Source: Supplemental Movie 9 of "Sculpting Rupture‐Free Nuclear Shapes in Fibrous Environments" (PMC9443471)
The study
The authors let cells attach to suspended, fibronectin-coated polystyrene fibers of controlled diameter and spacing, which mimic fibrous extracellular matrix, and ask how fiber geometry affects cell forces, the shape of the nucleus and its integrity.

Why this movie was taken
It follows one live cell after a drop of cell suspension is placed on the fibers. The printed label says the cell is spreading on a 200 nm diameter suspended fiber. The cell expresses mCherry with a nuclear localization signal (NLS, red), used to check the nuclear envelope: red signal leaking into the cytoplasm would indicate rupture. Red is overlaid on a grey transmitted-light image. Single panel; the thin horizontal line is the fiber. The cells are probably C2C12 mouse myoblasts (HT1080 human fibrosarcoma cells were also filmed this way). The methods give 3 min between images. The clock (h:min) runs from 00:00 to 01:00; scale bar 20 µm.

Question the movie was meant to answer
Where is the NLS signal in the cell over the hour, and does its distribution change?

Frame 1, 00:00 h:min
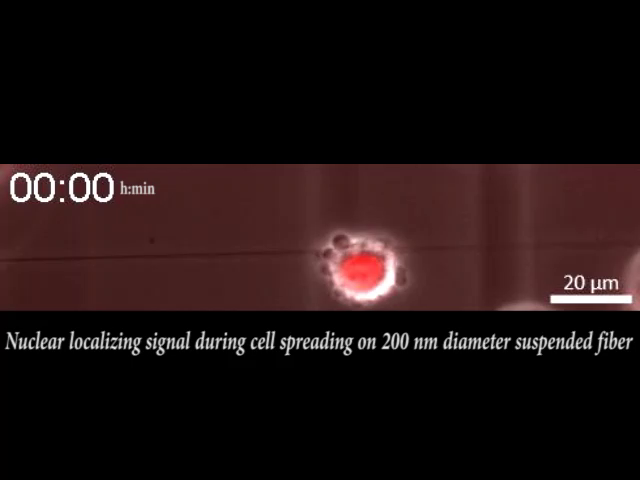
A cell in suspension is about to spread on a fibronectin-coated fiber far thinner than itself, probably a C2C12 myoblast. Integrins would bind the fibronectin and link it to actin, letting the cell extend along the fiber while actomyosin tension builds. That tension reaches the nucleus through the cytoskeleton and LINC complexes, and can stretch or squeeze it. The mCherry-NLS reporter tests whether the envelope withstands this: importins carry it through nuclear pores and an intact envelope keeps it concentrated inside, whereas a rupture would let it spill into the cytoplasm until repair and re-import restore the gradient.

At present the cell is in its early, rounded state, about 17 µm across, with the bright phase halo of a thick, barely spread body. It sits against the fiber, mostly to one side of it, and no protrusion yet runs along it. Rounded blebs stud its margin, where membrane has probably detached from the actin cortex under cortical pressure, as is common in freshly detached cells. mCherry-NLS fills one compact, roughly 10 µm oval, and the blebs lack obvious signal, consistent with a closed envelope before fiber-driven loading. The bright halo could hide a faint cytoplasmic pool, so this is the baseline for judging later leakage.

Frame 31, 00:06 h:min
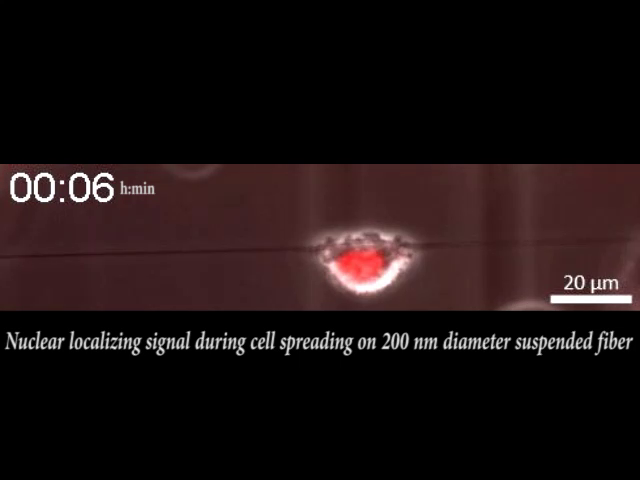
The cell has begun to spread, converting from a sphere into a bowl hung from the fiber. By 00:03 its fiber-facing side is drawing out small projections both ways along the fiber, and by 00:06 these have broadened into two shoulders, widening the contact to about 23 µm. Integrin engagement with fibronectin, followed by local actin assembly, probably drives this advance, while cortical tension keeps the unattached side smooth and rounded. The large blebs have gone from the free margin; small ones crowd the fiber side, where they may supply membrane or the cortex may still be remodeling.

The nucleus is changing with the cell: its NLS-filled outline goes from oval to roughly a half-disc, slightly longer along the fiber, shallower across it and flatter on the fiber side. Cytoskeletal pulling or squeezing could cause this, though rotation might contribute. mCherry-NLS stays concentrated there, with none evident in the new shoulders, so this early deformation has caused no detectable rupture.

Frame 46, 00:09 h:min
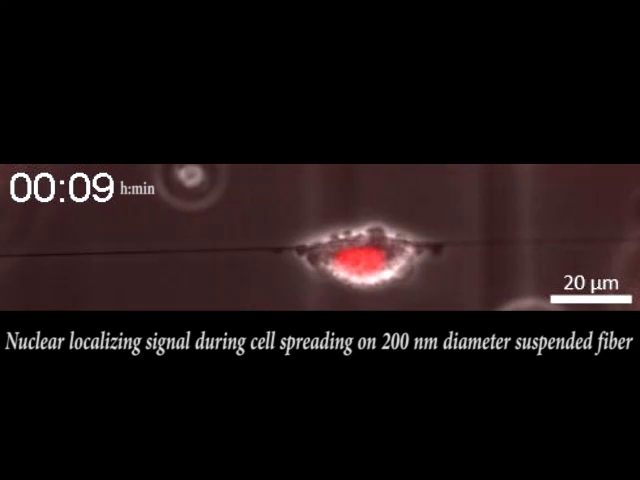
The cell is now turning from a bowl into a spindle, with protrusions extending along the fiber in both directions. Its two ends carry thin, phase-dark, lobed tips. The span reaches about 36 µm between the main lobes and about 41 µm counting a small bead farther out along the fiber at one end, much faster growth than in the first six minutes. New integrin contacts and actin assembly at the tips probably drive this, drawing on cell-body volume and folded membrane: the body hangs less deeply below the fiber and its halo dims as it thins. Blebs persist along the fiber side, including one larger lobe, so the cortex there is still remodeling.

The nucleus follows this elongation, becoming about 12.5 µm long and 6–7 µm across, from roughly 11.5 by 7.5. Continued lengthening along the fiber favors deformation by cytoskeletal tension and the narrowing cell over rotation alone. mCherry-NLS keeps a sharp edge and does not fill the new tips; a faint tint beside its fiber-facing edge could be blur, so there is still no clear sign of rupture.

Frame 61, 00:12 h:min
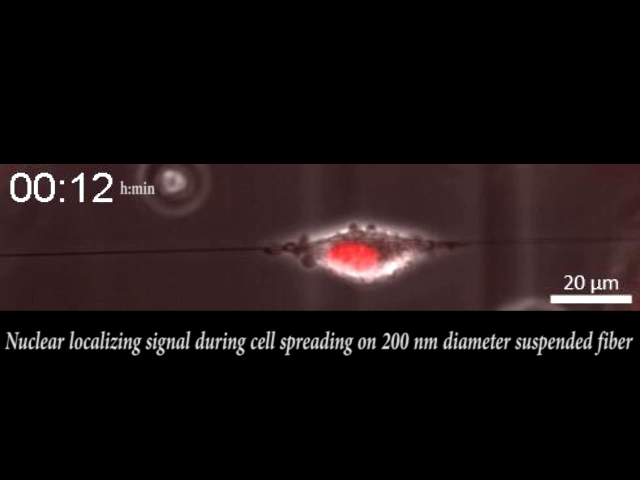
The cell keeps lengthening into a spindle, but its nucleus has stopped elongating in step. The tips now span about 50 µm along the fiber. One end is beaded and lobed, the other tapers finely, so new adhesion and actin assembly probably continue at both. The body drains further into these arms and hangs slightly less deeply. The large fiber-side bleb is gone, leaving two small ones, consistent with the cortex re-forming under the membrane and actomyosin pulling it back in.

The nucleus remains about 12–13 µm by 6–7 µm, but it has tilted slightly, drawn nearer the fiber and moved about 2 µm off-center toward the beaded end. Unequal cytoskeletal pull could do this, or it may be carried with the reshaping cytoplasm. The pause suggests early spreading repositions the nucleus more readily than it strains it, perhaps because the lamina resists. mCherry-NLS stays sharply bounded. As the body thins, a faint pool about a tenth as strong as the nucleus becomes measurable in the cytoplasm on the side away from the beaded end. The nucleus does not lose signal in step, so this is probably the reporter's resting cytoplasmic level rather than a rupture.

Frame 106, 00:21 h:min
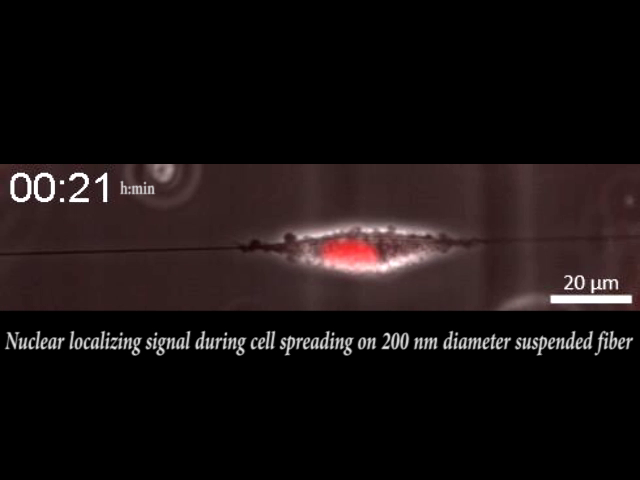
The cell is settling into a longer, slimmer spindle, and its advance along the fiber is slowing. The tip-to-tip span grows from about 51 to 60 µm, with over half the gain by 00:15; roughly 1 µm/min overall is well below the earlier burst. The body flattens from about 14 to 11 µm across, so its volume is probably still feeding the arms while rising membrane and cortical tension resist further extension. The large lobe beside the beaded arm is gone by 00:15. Small blebs keep changing along the margin and look sparser over the nucleus by 00:21, suggesting partial cortical stabilization.

The nucleus resumes slow elongation, from about 12 to 13.5–14 µm, with little clear narrowing, so the earlier pause was brief. It lies close beside the fiber and still off-center; tension along the spindle and confinement by the thinning body could both contribute. mCherry-NLS remains concentrated there. The faint cytoplasmic pool holds at roughly a tenth of the nuclear signal, and the blebs stay dark. This steady partition gives no sign of rupture, although halo overlap obscures the free-side edge.

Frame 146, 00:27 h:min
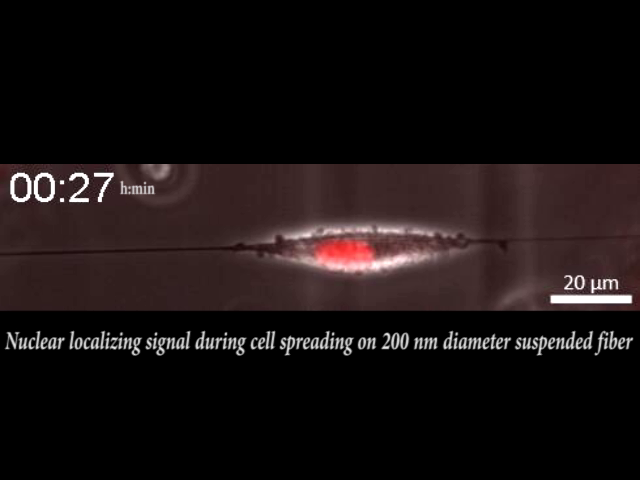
The cell picks up its pace along the fiber, so the slowdown at 00:21 was temporary, and it lengthens unevenly. The span grows from about 61 to 70 µm, roughly 1.6 µm/min: the beaded end gains about 2 µm by 00:24 and then mostly holds, while the thinner end puts out a small lobed tip along the fiber by 00:27. Probably each end alternates between new adhesion and pausing as tension builds. The body thins little.

The cortex is less settled than I suggested at 00:21. Two blebs appear on the free margin beside the nucleus at 00:24 and have gone by 00:27, with only a smaller one between their positions. Such brief blebs fit local cortical detachment and repair under contractile pressure.

The nucleus is about 14 µm long with little change in width (about 5.5–6 µm), though the halo makes that uncertain. It lies about 5 µm off-center, partly because the opposite arm grew and partly because the nucleus itself moved about 1 µm toward the beaded end. mCherry-NLS stays concentrated there; the faint cytoplasmic pool is still only 10–15% of it, and the blebs are dark, so no rupture is detectable.

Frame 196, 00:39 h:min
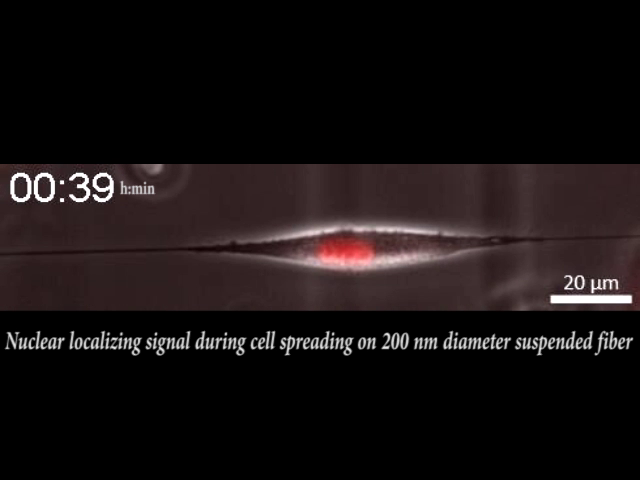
The cell keeps spreading at the pace of the preceding minutes, now by spurts at both ends. The span grows from about 70 to 90 µm, roughly 1.6 µm/min, with the beaded end advancing again and the opposite end moving by 00:33, pausing, then extending a thin tip by 00:39. New adhesions and actin assembly probably drive both arms. Blebs remain on the arms and margin at 00:33, but by 00:39 the outline is almost smooth. Better cortex-membrane attachment, or membrane drawn into the arms, could explain this.

The nucleus hardly responds: it stays about 14–15 by 6 µm and nearly stationary, so arm growth is not matched by nuclear stretch, perhaps because lamina resistance balances the load.

mCherry-NLS dims by about a quarter after 00:30, but the cell-free background in the same channel dims by about the same fraction. A shared change in illumination or display therefore explains it better than loss from the nucleus. The faint cytoplasmic pool stays at 10–15% of the nuclear signal, whereas a rupture would raise that share as the nucleus dimmed. A small leak cannot be excluded.

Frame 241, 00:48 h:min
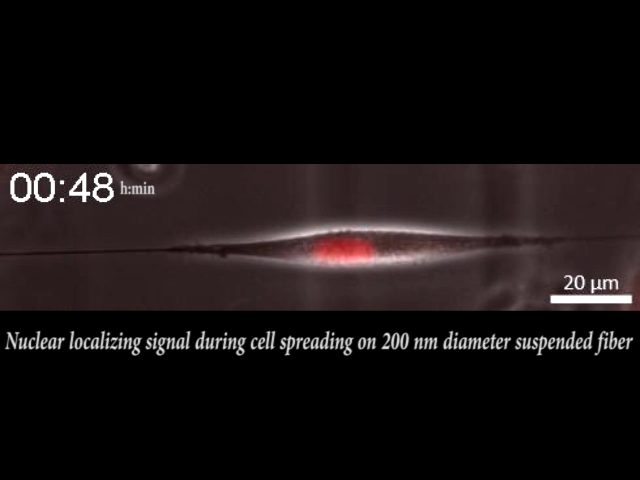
The cell is stretching into a thinner spindle, and its nucleus is lengthening again. The arm opposite the beaded end fills out by 00:42, becoming dark and knobbly, so cytoplasm has probably moved into the thin extension laid down earlier. Both tips then advance, mostly between 00:42 and 00:45, taking the span from about 90 to 98 µm before progress slows. Small fiber-side blebs are evident near the nucleus at 00:45 but subdued by 00:48, so the cortex is still being repaired locally.

The nucleus grows from about 14 to 15.5 µm long without measurable narrowing, even as the body around it thins slightly. My lamina-balance idea therefore described at most a pause; axial tension and the movement of cytoplasm into the arms could both drive this renewed stretch.

mCherry-NLS stays nuclear. It dims further to 00:45 and recovers a little by 00:48, roughly in step with the cell-free background, which again points to imaging rather than leakage. A faint pool in the cytoplasm is above background, strongest toward the arm opposite the beaded end, at about 12–17% of the nuclear signal. It shows no lasting increase, so it fits the reporter's usual cytoplasmic level and no rupture is detectable.

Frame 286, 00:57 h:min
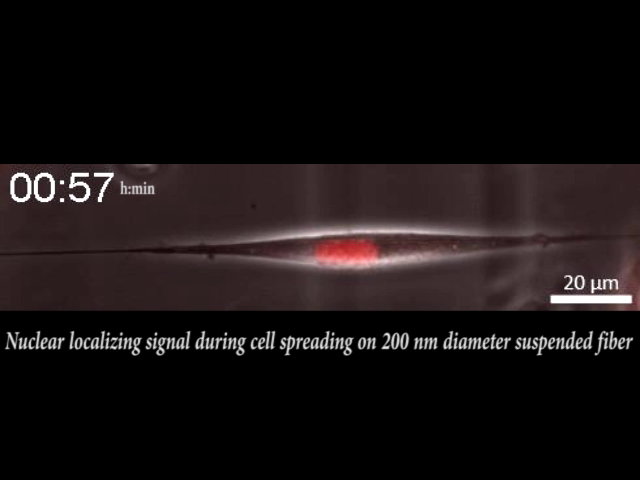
The cell is still elongating, with its two ends first taking turns and then advancing together. The beaded end gains about 3 µm by 00:51 while the other holds. The opposite arm then gains about 4 µm by 00:54, when the beaded end carries a small forked tip. By 00:57 both move, the beaded end farther, about 5 µm along the fiber as a fine taper. The span reaches about 114 µm, though the thin tips merge with the fiber. New adhesions and actin assembly probably drive each spurt. A rounded bleb appears on the opposite arm at 00:57, while the margin over the nucleus is smoother, so cortical instability now shows mainly on the arms.

The nucleus stays about 15.5–16 µm long and hardly moves as the body thins slightly. Over these minutes arm growth and nuclear stretch run apart, so extra length need not add nuclear load at once.

mCherry-NLS keeps its boundary, and the cytoplasmic pool stays near a tenth of the nuclear signal. Tiny specks in the cytoplasm at 00:54–00:57 are bright in transmitted light rather than in mCherry, so they are probably granules or vesicles and not leaked reporter. No rupture is detectable.

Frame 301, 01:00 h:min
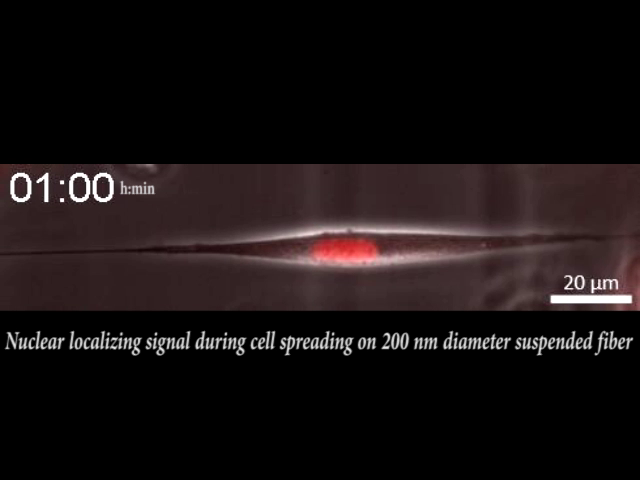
The cell is still creeping outward at one end while it fills the arms it has laid down. The tip opposite the beaded end advances about 3–4 µm and the beaded end about 1 µm, taking the span to about 118 µm. The rounded bleb on the opposite arm has gone, and that arm is smoother and darker farther out along the fiber, so cytoplasm and actin have probably filled the thin extension. The knob on the beaded arm has also gone. A small bleb now sits on the fiber side over the nucleus, so the cortex there has not stabilized as I suggested at 00:57.

The nucleus reaches about 16 µm long without measurable narrowing in this step. Over the hour it has gone from a compact oval of about 10.5 µm to a rod aligned with the fiber.

mCherry-NLS ends the hour concentrated in the nucleus. Nucleus, cytoplasm and background all brighten in this image, so the faint pool can be followed farther into the arms, but its share of the nuclear signal (about 9–14%) stays close to its earlier range. The envelope therefore seems to have withstood this deformation. A small leak could be missed; a sizeable one probably not, because in lamin A/C-deficient fibroblasts even the faster-recovering ruptures take about 13 min to regain half their nuclear signal [PMC4962089], longer than the 3 min between images.

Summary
A suspended cell turns one thin fiber into a track. Integrins probably bind its fibronectin, actin assembly drives the tips, and actomyosin tension and the narrowing cell body load the nucleus. The cell starts as a blebbing sphere about 17 µm across (00:00), becomes a bowl with two shoulders (00:06), then a spindle about 41 µm long (00:09). It continues in spurts, reaching about 70 µm at 00:27, 98 µm at 00:48, 114 µm at 00:57 and 118 µm at 01:00, still creeping outward. The thickness of the body drains into the arms. Blebs come and go and become sparser, which suggests incomplete cortical stabilization.

The nucleus changes from a compact oval about 10.5 by 8.5 µm to roughly 12.5 by 6.5 µm by 00:09. It then lengthens intermittently to a rod about 16 µm long, aligned with the fiber. mCherry-NLS stays concentrated inside it, so import and the envelope barrier appear to hold while nuclear shape changes.

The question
MCherry-NLS remains concentrated in the nucleus throughout the hour. Its outline changes with the nucleus, but its distribution between compartments does not clearly change. From 00:12, when the body is thin enough to measure, a faint pool fills the cytoplasm. It is about 10–17% of the nuclear signal toward the arm opposite the beaded end and less toward the other, with no lasting rise. The nucleus dims from 00:30 to 00:45 and brightens again by 01:00, but the cell-free background follows it, so this is an imaging change rather than leakage or bleaching.

Another movie of the study shows what a leak looks like: in a C2C12 cell in a microfluidic channel, the nucleus abruptly loses over 40% of its signal, the cytoplasmic share jumps from about 20% to 50–65%, and it is still raised 40 min later. Nothing like that happens here. The movie therefore clearly answers where most signal lies and argues against a large rupture, even one lasting minutes. It only partly excludes a small leak, because halo, saturation in the early nuclear signal and overlay obscure weak changes. This is one cell.

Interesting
1. Nuclear length broadly follows cell length, with short pauses: about 2 µm is gained by 00:09, then 3–4 µm more while the span nearly triples, or roughly 2 µm per doubling of the span. In spreading fibroblasts, nuclear flattening followed cell shape without needing actomyosin or LINC complexes, with excess lamina area unfolding until a limit [PMC8730821]. That could apply here, as could cytoskeletal tension. The trend is fairly certain, its cause is not: both lengths rise with time. Lamin A/C depletion, LINC disruption, myosin inhibition and a nuclear tension sensor would test this.

2. The nucleus does most of its narrowing by about 00:15–00:21 (from roughly 8.5 to 5.5 µm) and later lengthens at nearly constant width. Its projected area dips, then returns close to its starting value. That suggests reshaping without the marked flattening common on flat surfaces. Confidence is low because depth is unseen and halo hides one edge. Confocal stacks could measure volume and envelope folds.

3. The nucleus shifts about 4 µm toward the beaded end by 00:27, then stays within about 1 µm while the arms advance in alternating spurts that add up to nearly equal gains, about 24 µm each. It remains about 5 µm off-center. Balanced pulling or anchoring to the cytoskeleton could hold it. The position is fairly certain, the mechanism speculative. Laser-cutting one arm, or disrupting microtubules, actomyosin or LINC complexes separately, would reveal what holds it.

